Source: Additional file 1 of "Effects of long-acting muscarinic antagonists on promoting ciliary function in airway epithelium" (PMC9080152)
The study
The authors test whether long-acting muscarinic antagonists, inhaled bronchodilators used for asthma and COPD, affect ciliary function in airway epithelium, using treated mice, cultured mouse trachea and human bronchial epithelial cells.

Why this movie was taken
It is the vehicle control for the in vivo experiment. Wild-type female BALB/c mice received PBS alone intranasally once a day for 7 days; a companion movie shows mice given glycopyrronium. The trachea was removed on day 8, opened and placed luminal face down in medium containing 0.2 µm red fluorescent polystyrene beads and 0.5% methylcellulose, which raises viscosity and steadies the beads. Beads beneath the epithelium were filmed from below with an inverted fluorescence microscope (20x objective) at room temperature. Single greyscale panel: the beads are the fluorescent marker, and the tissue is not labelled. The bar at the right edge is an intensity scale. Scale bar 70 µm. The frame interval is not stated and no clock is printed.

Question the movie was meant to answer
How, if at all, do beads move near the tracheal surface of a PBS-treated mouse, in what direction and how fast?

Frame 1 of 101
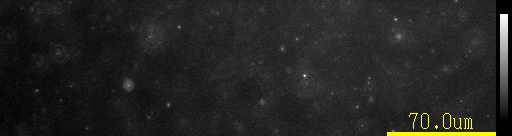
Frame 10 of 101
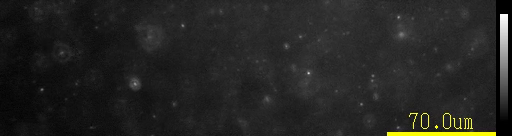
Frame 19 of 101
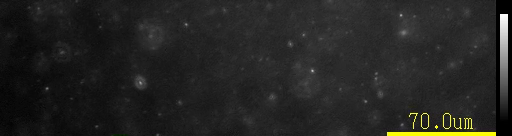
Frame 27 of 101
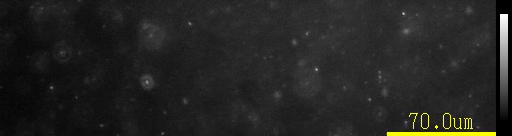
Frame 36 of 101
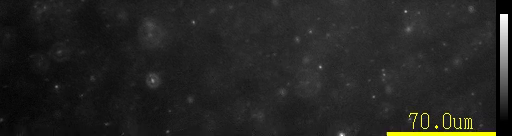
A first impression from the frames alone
Two held particles rock at different rates and may be reporting individual ciliary beats, perhaps aliased. Seen: the small disc swings 2 to 3 µm along the flow line about every 3.9 frames while its neighbours drift smoothly. The large disc's core trembles by 1 µm or less at a slightly different rate, per the earlier notes. Inference: each is held on a separate ciliary tuft, so a flow assay may also carry a beat-frequency readout. If the 100 steps lasted 4.4 s, which is a guess, 0.254 cycles per frame would be about 5.8 Hz if read directly or about 17 Hz as the first alias. The alias would fall in the 11 to 19 Hz range cited in the summary. It would also reverse the apparent order of fast and slow strokes.

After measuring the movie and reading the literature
One stuck bead rocks, probably with beating cilia
In one film of a mouse windpipe lining, 4 of 7 fixed fluorescent spots that were checked rock rhythmically, one of them strongly, most likely because beating cilia move them, but no cilia were filmed there and the film is too slow to tell about 6 beats per second from about 17.

What cannot be tested comes first: no cilia are visible, none were arrested, exposure is not given and no faster film exists. The mover is therefore inferred, and attachment to an individual cilium is shown for none of the discs.

The rocking itself is real. Of 7 fixed spots measured, 4 rock above chance and 3 do not; the spots were chosen after seeing a power map. Only the small disc is strong: 2.4-2.6 µm, nearly horizontal and roughly downstream, at 0.2545 cycles per frame. The large disc trembles by 0.8 µm with power split between about 0.27 and 0.32. Two more rock more weakly, in no preferred direction, and share a rate near 0.435, which argues against each spot having its own rhythm. One spot in the companion flow movie rocks weakly too.

The file has a 4-frame compression cycle, uncomfortably near the 3.9-frame swing. The swing slips steadily against it, survives its subtraction and is absent from other spots, so compression is unlikely.

The likeliest cause is cilia beneath the particle. Beads of this size stick to mouse tracheal cilia and swing about 3 µm in methylcellulose. Nearby pulsing flow shaking a tethered particle is the main rival, nearly as good for the three weak discs.

The alias warning is sound and unresolved. The paper's 4.4 s trace appears to show this movie at full length, giving about 44 ms per frame and 5.8 or 17.0 Hz, possibly 28.5. Ink tips beat at 15 Hz, range 8-22, so 5.8 Hz is below the range. Yet the core shows no extra smear in mid-swing, whereas simulated 17 Hz shows it from about quarter-frame exposure, and the downstream stroke is faster if read directly. The real core matched no simulated core, and the asymmetry is small and from one disc. I lean to 5.8 Hz only slightly.

The paper treats beads as flow markers and ink as the beat marker; I found no mention of held beads in the passages, Figs 1 and 2 or supplement text read, and the Fig. 1A crop excludes the small disc. Beads reporting ciliary beat are known. What remains new is one strong chance instance in a flow film.

One caution may matter more. The Fig. 1A panel labelled GLY matches, by position of its conspicuous streaks and ring, this movie, captioned PBS, and the scale bars differ about twofold. Treatment and micrometre values here are insecure; with the figure's bar the swing would be about 1.3 µm.

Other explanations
1) Shaking by pulsing flow near cilia, particle tethered to mucus or debris: about 20% for the small disc, 40% for the rest. For: tremors of about 1 µm or less, nearly isotropic in two discs, split spectrum in the large one, shared 0.435 rate in two neighbours. Against for the small disc: 2.4 µm swing while nearby beads look smooth. It would report beat rate, not an individual cilium. 2) Compression at the 4-frame cycle: about 3%; for, near-coincident period; against, phase slip, survival after subtraction, still spots. 3) Stage or lamp vibration: under 2%, still spots and unequal rates. 4) Defocus or tilt: could change the apparent amplitude, not the rhythm. 5) Motile microbe: about 2%, stays in place.

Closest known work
Nearest opened: PMC6197291 (passages; shares author Ikegami): 0.2 µm sulfate fluorescent beads stick to tips of isolated mouse tracheal cilia and report asymmetric beating, slowed by methylcellulose. Same principle, species and bead size. Left as new: only that a fixed spot rocks in an intact-tissue flow film. Also opened: PMC3555913, quantum dots on mouse tracheal cilia tips; PMC7590254 (passages), same group's flow-bead and ink-tip assays kept separate. Listings only: PMC4518617, PMC5510807, PMC12566158.

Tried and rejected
Patch registration gave integer-step tracks for weak discs and locked onto passing beads. Principal-component peaks alone rejected: random background windows reached R2 0.67, and a patch at (326,35) with 0.1315 cycles/frame is left out because beads cross it. A weak 0.333 peak at (38,11) was not rechecked by centroid. In the first principal component the large disc's halves gave 0.261 and 0.274, not one steady rate. Smear test limits exposure but does not settle the alias. Two scripts failed and were rerun. No file timing was available.

